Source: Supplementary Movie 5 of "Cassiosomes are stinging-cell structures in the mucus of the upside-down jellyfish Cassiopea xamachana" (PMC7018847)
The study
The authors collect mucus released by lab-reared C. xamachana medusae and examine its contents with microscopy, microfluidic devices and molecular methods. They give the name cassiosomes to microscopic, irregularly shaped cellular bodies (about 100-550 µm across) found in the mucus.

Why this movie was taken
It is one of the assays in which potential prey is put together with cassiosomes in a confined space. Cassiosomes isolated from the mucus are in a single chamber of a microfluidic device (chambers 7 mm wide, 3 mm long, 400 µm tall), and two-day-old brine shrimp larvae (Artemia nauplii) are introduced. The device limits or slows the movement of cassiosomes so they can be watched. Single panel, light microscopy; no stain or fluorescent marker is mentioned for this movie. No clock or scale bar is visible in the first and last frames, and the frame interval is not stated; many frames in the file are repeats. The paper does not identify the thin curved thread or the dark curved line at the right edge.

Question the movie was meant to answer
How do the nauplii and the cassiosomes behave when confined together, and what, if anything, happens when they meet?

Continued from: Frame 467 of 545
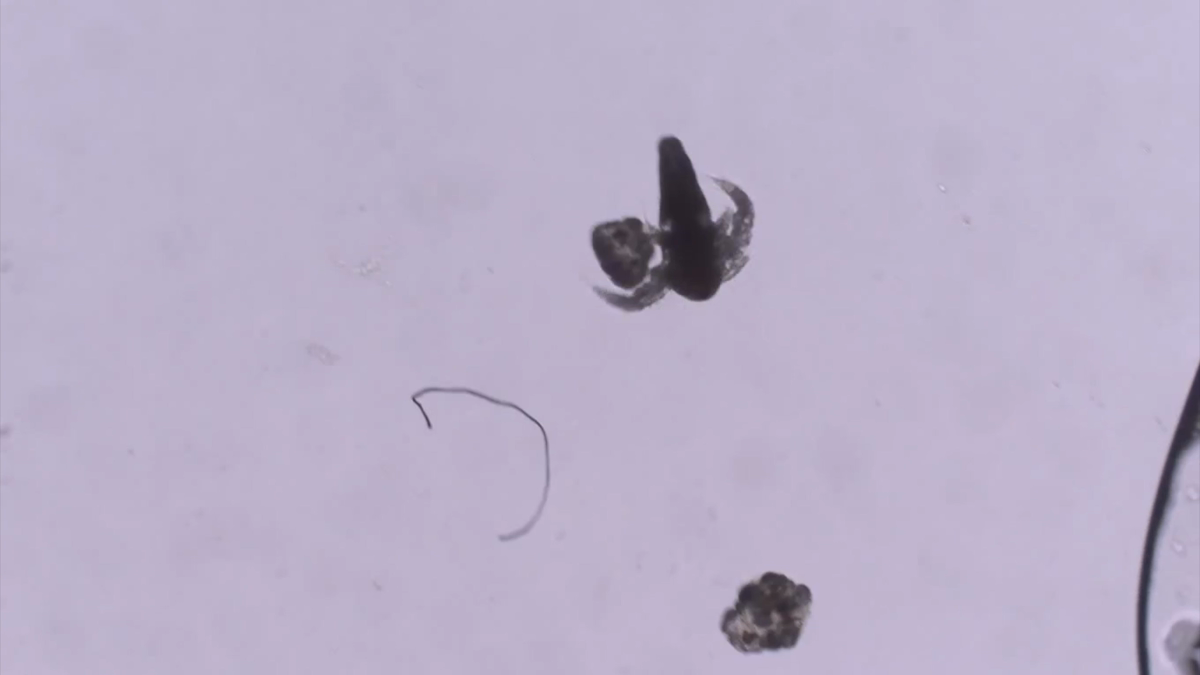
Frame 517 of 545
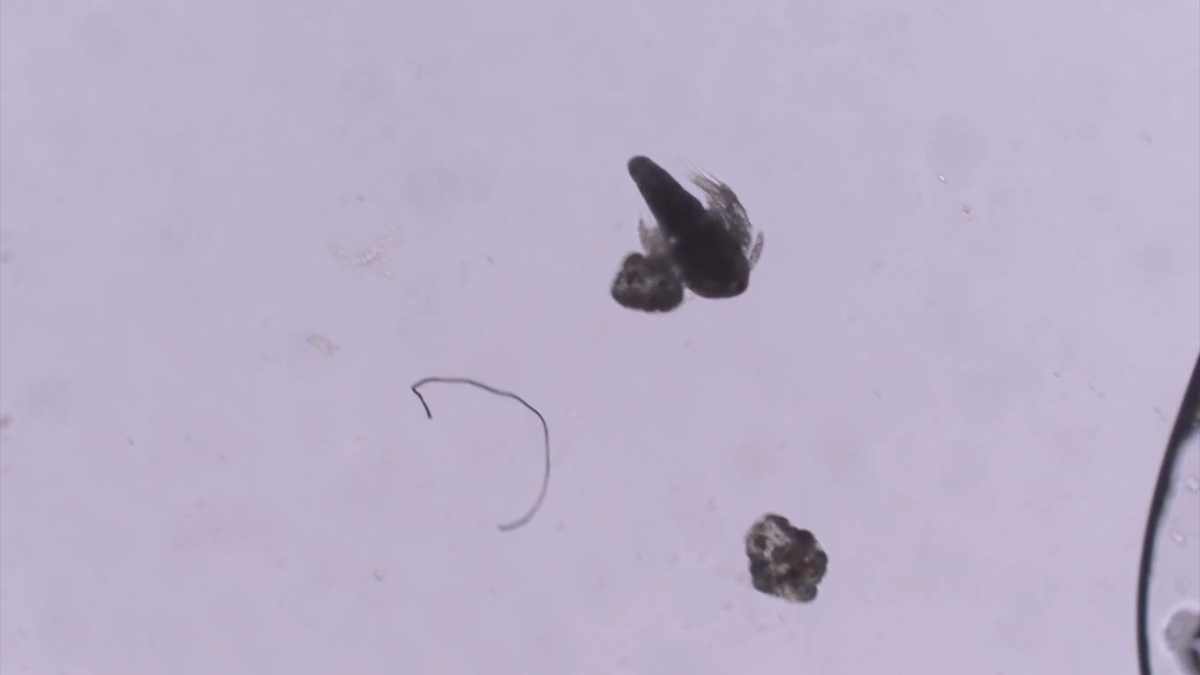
The paired nauplius manages one more antennal sweep, then falls almost still, fitting rowing that is failing rather than fully blocked. The second antenna beside the cassiosome leaves its outstretched position early and folds back or passes out of sight behind the body and cassiosome. The head swings toward the free side, the direction a power stroke on the near side would drive. About half of the roughly 25 degree turn comes around that sweep; the rest builds up slowly with no visible recovery stroke, so something other than rowing may be supplying it. The free-side second antenna stays folded with its setae fanned.

That sweep weakens my suggestion that the cassiosome stops the near limb from closing, though it may still obstruct recovery. Venom disrupting nerve or muscle is probable but unproven.

The cassiosome slips slightly tailward as the limb sweeps, then returns to its earlier level along the body and closes the narrow gap, now pressed against or overlapping the larva. Tightened attachment or ciliary pushing could bring it there. The untouched cassiosome keeps creeping, by more than half its width, and makes nearly a quarter turn, so cassiosome movement does not require captured prey.

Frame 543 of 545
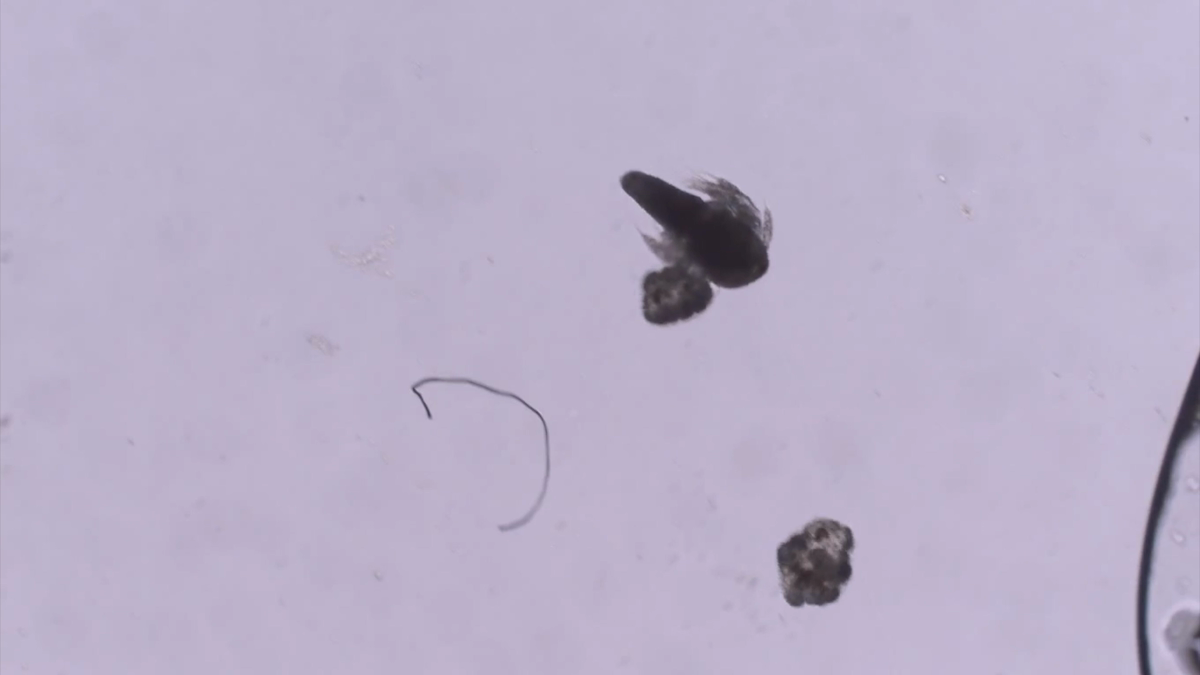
The paired nauplius is now being turned rather than rowing: it and the cassiosome rotate together by about 15 degrees, with almost no net travel. Both sides' visible limb setae stay angled back with no sweep or reach ahead of the head, and the first antenna on the free side simply turns with the head. At this size, water drag should stop coasting quickly, so a continued turn probably needs a continuing force. Ciliary beating by the attached cassiosome is a good candidate. The untouched cassiosome creeps by over a third of its width and turns about 60 degrees in the opposite sense. A single gentle swirl should turn both the same way, so shared flow is a weaker explanation than each being driven by its own cilia, although small limb movements hidden behind the body remain possible.

Keeping their relative positions supports attachment, although no tubule is identifiable. The clip ends with rowing lost after prolonged contact, consistent with venom acting on nerve or muscle. One larva, still burdened and with no free larva in view, cannot show whether this is paralysis, exhaustion or a reversible pause; death is not shown.

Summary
Cassiosomes are motile cell bodies shed in jellyfish mucus. Other work shows an outer layer rich in stinging cells and movement by cilia (PMC10826341), which could let them harm prey away from the medusa. In the first sequence (frames 144-248), a nauplius rows with its second antennae and turns often. At 211 its first antenna comes within about a seventh of a cassiosome's length; by 214 the cassiosome has jumped and spun, from wake or a brief touch, and the larva has swum off. The cassiosomes otherwise creep and turn slowly, probably by cilia. The second clip opens at 321 with no larva in view. Two nauplii arrive; one touches the isolated cassiosome with a first antenna at 334, has a second antenna curled around it at 336, and carries it while still stroking until about 370. From 375 to 399 it makes no clear full stroke as a free nauplius keeps rowing until it leaves view by 394. Uneven one-sided movements return between 415 and 446, and one near-side sweep occurs soon after 467. By 543 larva and cassiosome only rotate together. Venom from discharged nematocysts probably weakens nerve or muscle, but no discharge was resolved.

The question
The movie answers partly. Apart, the nauplii row normally and the cassiosomes creep, and a near or glancing encounter does not stop a larva at once (211-214). After the touch at 334, the cassiosome stays with or close beside the larva and useful rowing is lost. The fall in travel is abrupt: the larva still moves about 0.4 body length in one step at 372-375, but about an eighth or less per step from 379 on. Limb movement fades more unevenly, to no visible stroke by 517-543. This is compatible with the card's "swift reaction", but without a frame interval it cannot be timed. The free nauplius makes sharing the chamber an unlikely cause. In the paper's dish assays, larvae in plain seawater are still swimming 60 seconds later, whereas those with isolated cassiosomes are largely still; larvae in mucus alone are described as trapped but not killed. Venom is the likeliest cause, but load, obstruction and exhaustion remain possible. One larva was followed, and its death is not shown.

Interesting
1. The first antennae still swing while the second antennae make no full stroke (385-399). Swimming muscles may be affected first, or merely hindered nearby. Confidence is low. High-speed video of nauplii carrying inert beads or cassiosomes with discharged capsules would separate load from venom.

2. The captured cassiosome shifts headward from the trunk tip by more than its own length (375-463), then keeps that level apart from a brief slip and closes the last gap to the body (467-517). It could be crawling by cilia on a slack tether, reaching fresh cuticle for further stings, or be moved by the larva's limbs. Confidence is high for the shift, low for its cause. Labelling cilia and tubules, or blocking ciliary beating, would test this.

3. Larva and cassiosome finally turn together one way while the untouched cassiosome turns the other way (467-543), which argues against one swirl moving both. The untouched one also reverses its drift as if following a small loop, like the circling shown in the paper's motility movie. Cilia could be moving failing prey. Confidence is high for the opposite turning, low for cilia as the force on the larva. Tracer beads would map flow, and cassiosomes with stopped cilia would show whether turning persists.

